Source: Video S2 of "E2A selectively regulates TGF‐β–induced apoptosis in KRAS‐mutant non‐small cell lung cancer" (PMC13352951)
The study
The authors work with human non-small cell lung cancer cell lines, with mutant or wild-type KRAS. They use siRNA to reduce the transcription factor E2A (E12/E47, gene TCF3) and examine how the cells respond to TGF-β1, including growth, apoptosis and epithelial-mesenchymal transition.

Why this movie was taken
It is one of four time-lapse movies comparing control or E2A siRNA, each with or without TGF-β1. Here A549 cells (mutant KRAS) received control (scrambled) siRNA and TGF-β1 (5 ng/mL) after serum starvation. Grey is the transmitted-light image of the cells; green is NucView 488, a DEVD-based substrate that reports caspase-3 activity. Single panel, IncuCyte live-cell imaging. The methods give one image every 2 h over 72 h of treatment; the printed clock in this file runs from day 0, 0:00 to day 1, 8:00 (32 h), over about 9 distinct frames. Scale bar 60 µm.

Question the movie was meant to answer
In control-siRNA cells given TGF-β1, does caspase-3 signal appear over time, in how many cells and when, and does cell shape change?

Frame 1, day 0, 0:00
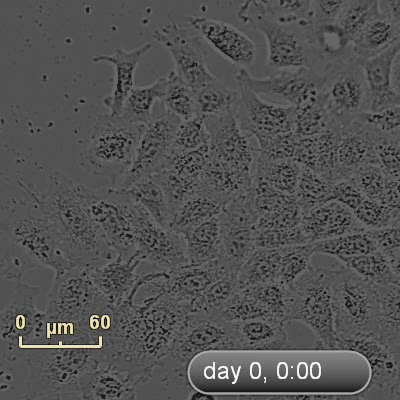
These A549 cells, a human lung adenocarcinoma line driven by mutant KRAS, still form an epithelial-like sheet, and no caspase-3 activity is detectable in any of them. Most are broad, flat and pressed against their neighbours, with granular cytoplasm around oval nuclei, some with visible nucleoli. At the free edge beside bare substrate, a few cells already look branched or extend protrusions. Elongated shapes therefore exist at the start and cannot by themselves be credited to TGF-β1. One dark, rounded, haloed cell, half hidden at the border of the view, could be in mitosis, loosely attached or dying; a single partial view cannot tell, but the visible part carries no reporter signal.

From other work, TGF-β1 binds its type II and type I receptors, which phosphorylate SMAD2/3; these join SMAD4 in the nucleus and change transcription. In carcinoma cells the result can be growth arrest, EMT or apoptosis, depending on partner factors and on survival signalling such as that from KRAS. Scrambled siRNA should leave E2A at its normal level, so this movie gives the reference response.

NucView 488 stays dark until caspase-3-like proteases cut its DEVD sequence, freeing a dye that binds DNA, so an executing cell should light up at its nucleus. The test is whether, and in how many cells, that happens, and whether the sheet loosens into spindle-shaped cells.

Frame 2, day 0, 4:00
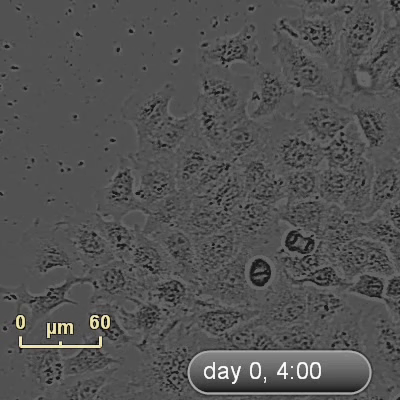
Cells in this sheet are dividing, not dying, four hours into TGF-β1. Two neighbours, where only flat cells lay before, have rounded up: one holds its chromosomes in a dark metaphase plate, and the other has separated them into two masses with the cell body pinched between, so it is in late anaphase or telophase. Two compact cells side by side near them, next to a gap, may be daughters of a division completed in the interval, though retraction could look the same. None of these carries caspase-3 signal, and nor does any other cell.

TGF-β1-induced arrest typically acts in G1, so these cells had probably passed that point before SMAD-driven transcription could stop them; their division does not rule out later arrest.

Allowing for a shift of the field, the branched cell at the upper edge has flattened against its neighbour, while a lower edge cell has become branched. This looks like ordinary edge motility rather than EMT, since the sheet stays cohesive.

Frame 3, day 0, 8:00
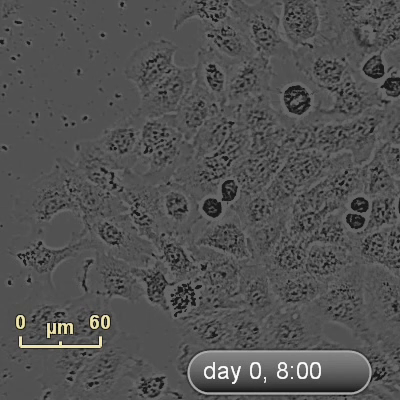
The sheet is still proliferating at eight hours, with more cells in or just out of mitosis than before. Two pairs of small, compact daughters sit side by side in the sheet, and a third, angular pair near the upper edge is probably also post-mitotic. Another cell has rounded up fully and shows two dark bars with a clear zone between them, so it is probably in anaphase. The field has shifted, but the pairs do not line up with the two earlier mitoses, and flat cells occupy those sites. The earlier daughters have probably respread.

TGF-β1 has therefore not yet blocked mitotic entry. These cells were probably past its G1 control point, or mutant KRAS may be sustaining cycling.

No cell shows caspase-3 signal, so rounding here reads as division, not apoptosis. One cell near the lower gap looks compact, haloed and coarsely granular, which could be stress or vesicle accumulation, but it is reporter-negative; the neighbour beside it at the gap has drawn up into a compact polygon but keeps ordinary cytoplasm. The sheet remains largely cohesive, with no clear spindle conversion.

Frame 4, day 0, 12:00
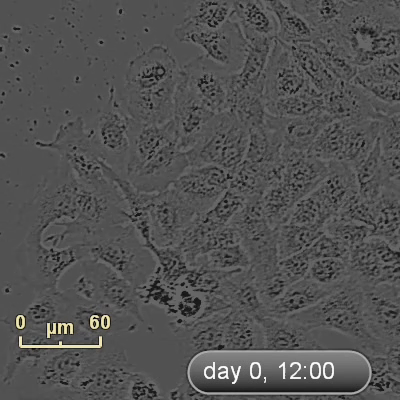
The burst of division has ended for now. The compact daughter pairs seen at eight hours are gone and flat cells cover those places, so they have probably respread, and no cell is clearly in mitosis. This fits the onset of TGF-β1-induced G1 arrest, but mitosis lasts only about an hour, so one frame without it proves little.

The coarsely granular cell beside the lower gap now appears to be deteriorating: a compact, clumped, phase-dark body lies there among loose-looking granules. Dark granular material also fills the place where its compact neighbour lay, so a second cell has probably begun to fail. Both sites remain caspase-3-negative, as does every other cell. The cells could be dying before detectable substrate cleavage, dying without caspase-3, or be severely stressed.

At the free edge, cells have drawn out a long, narrow strand ending in a pointed protrusion, and some inner cells look slimmer and more aligned. Early EMT is possible, but migration and crowding could do the same.

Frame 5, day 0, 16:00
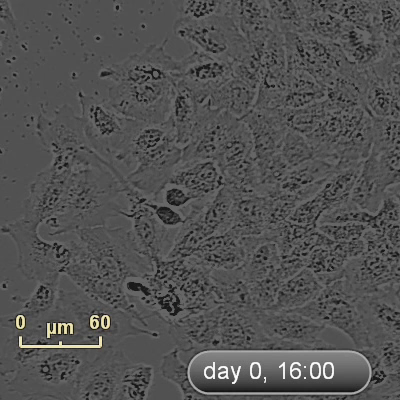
The A549 cells are still dividing at 16 hours. Two compact cells of similar size now sit side by side where only flat cells lay four hours ago, each still anchored by short, pointed processes. They are most likely daughters of a division completed within this interval and starting to respread. Two shrinking cells are less likely, since they are smooth, unblebbed and free of caspase-3 signal. The mitotic lull at 12 hours was therefore not a complete arrest, although one pair cannot show whether TGF-β1 has slowed cycling.

Beside the lower gap, the dark granular material has condensed into a smooth, elongated body, while the neighbouring clumped body has lost its round outline. This supports degeneration or debris, but without detectable caspase-3 activity, as everywhere else in the field.

Edge cells have retracted one pointed protrusion and extended several others, and the long strand persists. Such turnover is active migration; it could accompany early EMT, but the sheet remains cohesive.

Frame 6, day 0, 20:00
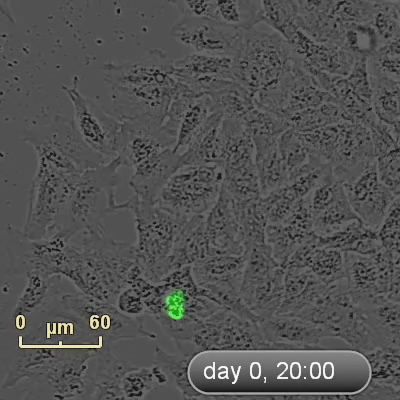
One A549 cell has now activated caspase-3-like proteases, the first in this field, at about 20 hours. The uneven, nucleus-sized NucView signal sits where the clumped body lay beside the lower gap, so it most likely marks that same degenerating cell. This corrects my lean toward debris or caspase-independent death. Because visible deterioration came hours earlier, cleavage may have been below detection, or caspase-3 may have been activated late in a cell already failing; uptake of the remains by a neighbour is also possible. The smooth body next to it is now rounder and granular, but reporter-negative.

TGF-β1 may have triggered this death, but one cell among dozens could equally be background loss after serum starvation and transfection.

The compact pair has gone without any signal at its site, consistent with daughters respreading. The long strand has broken or retracted, opening bare substrate, and one edge cell is slimmer and more spindle-like. Cohesion is loosening locally, while most of the sheet remains flat and joined.

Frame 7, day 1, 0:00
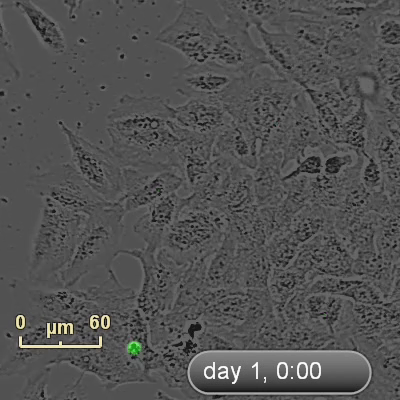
A second A549 cell has probably activated caspase-3. Once the field's shift is allowed for, the compact, round NucView signal falls not on the first dying cell but on its reporter-negative neighbour, the smooth body that was rounding at 20 hours. Round, bright and only about 11 µm across, it fits condensed chromatin in a shrunken cell. No signal is seen at the first cell's site, and very dark, clumped bodies lie close by. They may be its collapsed remains after leaking or shedding dye-bound DNA, or other failing cells; the printed clock hides the strip beside them, so a slightly displaced signal could also be missed. Only one positive cell is visible now, and deaths confined to one spot could reflect local stress as easily as TGF-β1.

Elsewhere, two compact, reporter-negative cells have appeared side by side where flat cells lay, most likely new daughters, so division continues at 24 hours. Neighbours have spread over part of the opened gap. The spindle-like edge cell persists, but most cells remain flat and joined, without wholesale EMT.

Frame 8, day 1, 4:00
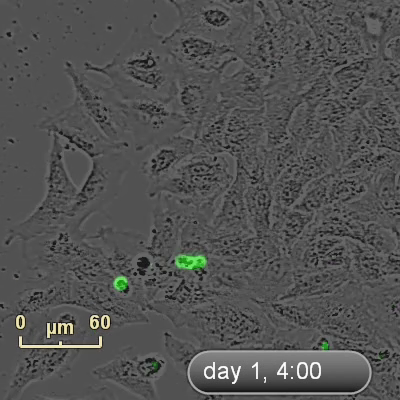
Cell death is expanding at the sheet's lower edge while most A549 cells survive. Once the field's shift is allowed for, a large two-lobed NucView signal lies over or beside the dark clumped bodies of four hours ago. These may be one or two further cells that have now activated caspase-3, or the first positive cell seen again after being partly hidden; drifting debris cannot be excluded. The compact positive body persists, displaced by about 16 µm as a loosely attached corpse could be. A dark, haloed, reporter-negative sphere nearby may be another dying cell.

Three smaller signals, one barely above background, lie in ground outside the previous view. One is in a rounded, haloed body whose site was in view at 20 hours without signal, so it most likely turned on between 20 and 28 hours; onset at the other two is unknown. They do show that death is not confined to one spot, weakening the local-stress explanation; TGF-β1 remains unproven as the cause.

The compact pair has gone without signal, consistent with respreading daughters. Several broad edge cells have narrowed and parted, opening a gap between them. This fits contractile, EMT-like loosening, but the interior remains flat and cohesive.

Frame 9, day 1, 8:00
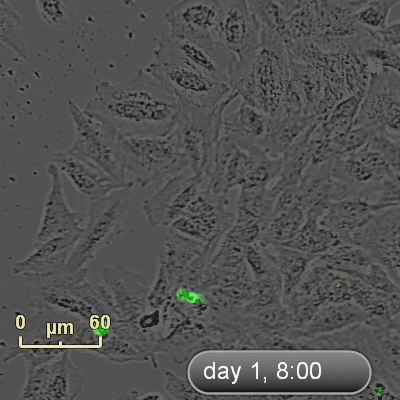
One A549 cell is turning on caspase-3 signal more strongly while those already positive move further into late apoptosis; no death begins at a clearly new site. Near the lower border, the site that was barely above background four hours ago is now distinctly bright, as expected if substrate cleavage is still building there. Once the field's shift is allowed for, the two-lobed NucView body is the same one, tilted and about a third smaller, as expected of condensing chromatin that keeps its bound dye. The round positive corpse has drifted about another 16 µm, so it is poorly attached. The dark sphere has lost its halo and collapsed into an irregular ring with only faint signal at its rim, perhaps lysis without strong caspase-3 activity. The other two weaker sites are hidden or cut off by the border. Scattered specks in intact cells are far smaller than nuclei, so probably debris or noise.

No mitosis is evident. One edge cell has withdrawn its long process and respread broadly, while others beside the persistent gap stay narrow and spindle-like, and cells in the sheet look more aligned than at the start. By 32 hours, then, the control cells show sparse, late caspase-3 signal and partial, reversible edge loosening, without wholesale EMT. In other work, A549 cells at this TGF-β1 dose were clearly elongated by 48 h (PMC1177991), so the change may still be early.

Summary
TGF-β1 receptors signal through SMAD2/3-SMAD4, and other work shows carcinoma cells may respond with arrest, EMT or apoptosis. These A549 cells should keep normal E2A, and mutant KRAS survival signalling may buffer them. They began as a cohesive, caspase-3-negative sheet that already had some branched edge cells. Mitoses or compact daughter pairs appeared at 4, 8, 16 and 24 h, so TGF-β1 did not impose complete early arrest; none were evident at 28 or 32 h. One cell beside the lower gap turned coarsely granular by 8 h and clumped by 12 h, when its neighbour also seemed to fail; NucView marked the first site at 20 h and the neighbour's at 24 h. By 28 h the signal included a two-lobed body and three weaker sites outside the previous view. At 32 h the faintest of these had strengthened and the older corpses had shrunk or drifted, without clear new sites. Edge cells repeatedly extended, narrowed, parted and respread, while most of the interior stayed flat and joined.

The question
Largely answered for the first 32 h. Caspase-3 signal does appear, but late and in few cells: none through 16 h, one at 20 h, one at 24 h, about five sites at 28 h (one barely detectable) and three clear ones at 32 h, among dozens of cells. The field shifts and the clock hides part of it, so these are not cumulative counts. Shape changes modestly: some edge cells become spindle-like, gaps open (20-32 h) and a local alignment index rises from about 0.20 to 0.29, but some cells respread and there is no wholesale EMT.

The companion movies, one field each, help with cause. Video S1, by its place in the series the untreated control, shows at most one clear positive object per frame and stays cobblestone, with no steady rise in alignment. Sparse death is therefore close to background here, while edge loosening is more likely, though not proven, to be a TGF-β1 effect; E2A siRNA alone (Video S3) also reached about 0.28 in its last frame. E2A siRNA alone gave seven clear signals at 32 h; E2A siRNA plus TGF-β1 (Video S4) gave at least 38, some merged, and many spindle-like survivors. Normal E2A thus appears to protect these cells from TGF-β1-associated death, but replicate fields are needed. This file stops at 32 of 72 h.

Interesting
First, one cell visibly deteriorated about 12 h before its site became NucView-positive. Dark, clumped, reporter-negative bodies also precede the first strong signals in Video S3. That makes a detection lag or display threshold plausible beside late caspase-3 activation in a cell already failing by another route. Confidence is moderate, because field shifts complicate tracking. Imaging every few minutes with a membrane-integrity dye, with and without a pan-caspase inhibitor, would separate these.

Second, division continued to about 24 h and was then not seen, whereas Video S1 still shows a compact daughter-like pair at 32 h. Cells past the G1 control point may finish their cycle before arresting, or KRAS may sustain cycling; few mitoses, 4 h sampling and a denser untreated field make late arrest a low-confidence idea. A FUCCI reporter or EdU pulses, with and without TGF-β1, would test it.

Third, several deaths clustered near the lower gap and edge. Weak attachment, local stress or signals from dying neighbours could contribute; the weaker signals elsewhere argue against a purely local cause. Confidence is low. Mapping deaths against edge distance across many fields, and altering matrix coating or cell density, would test this.

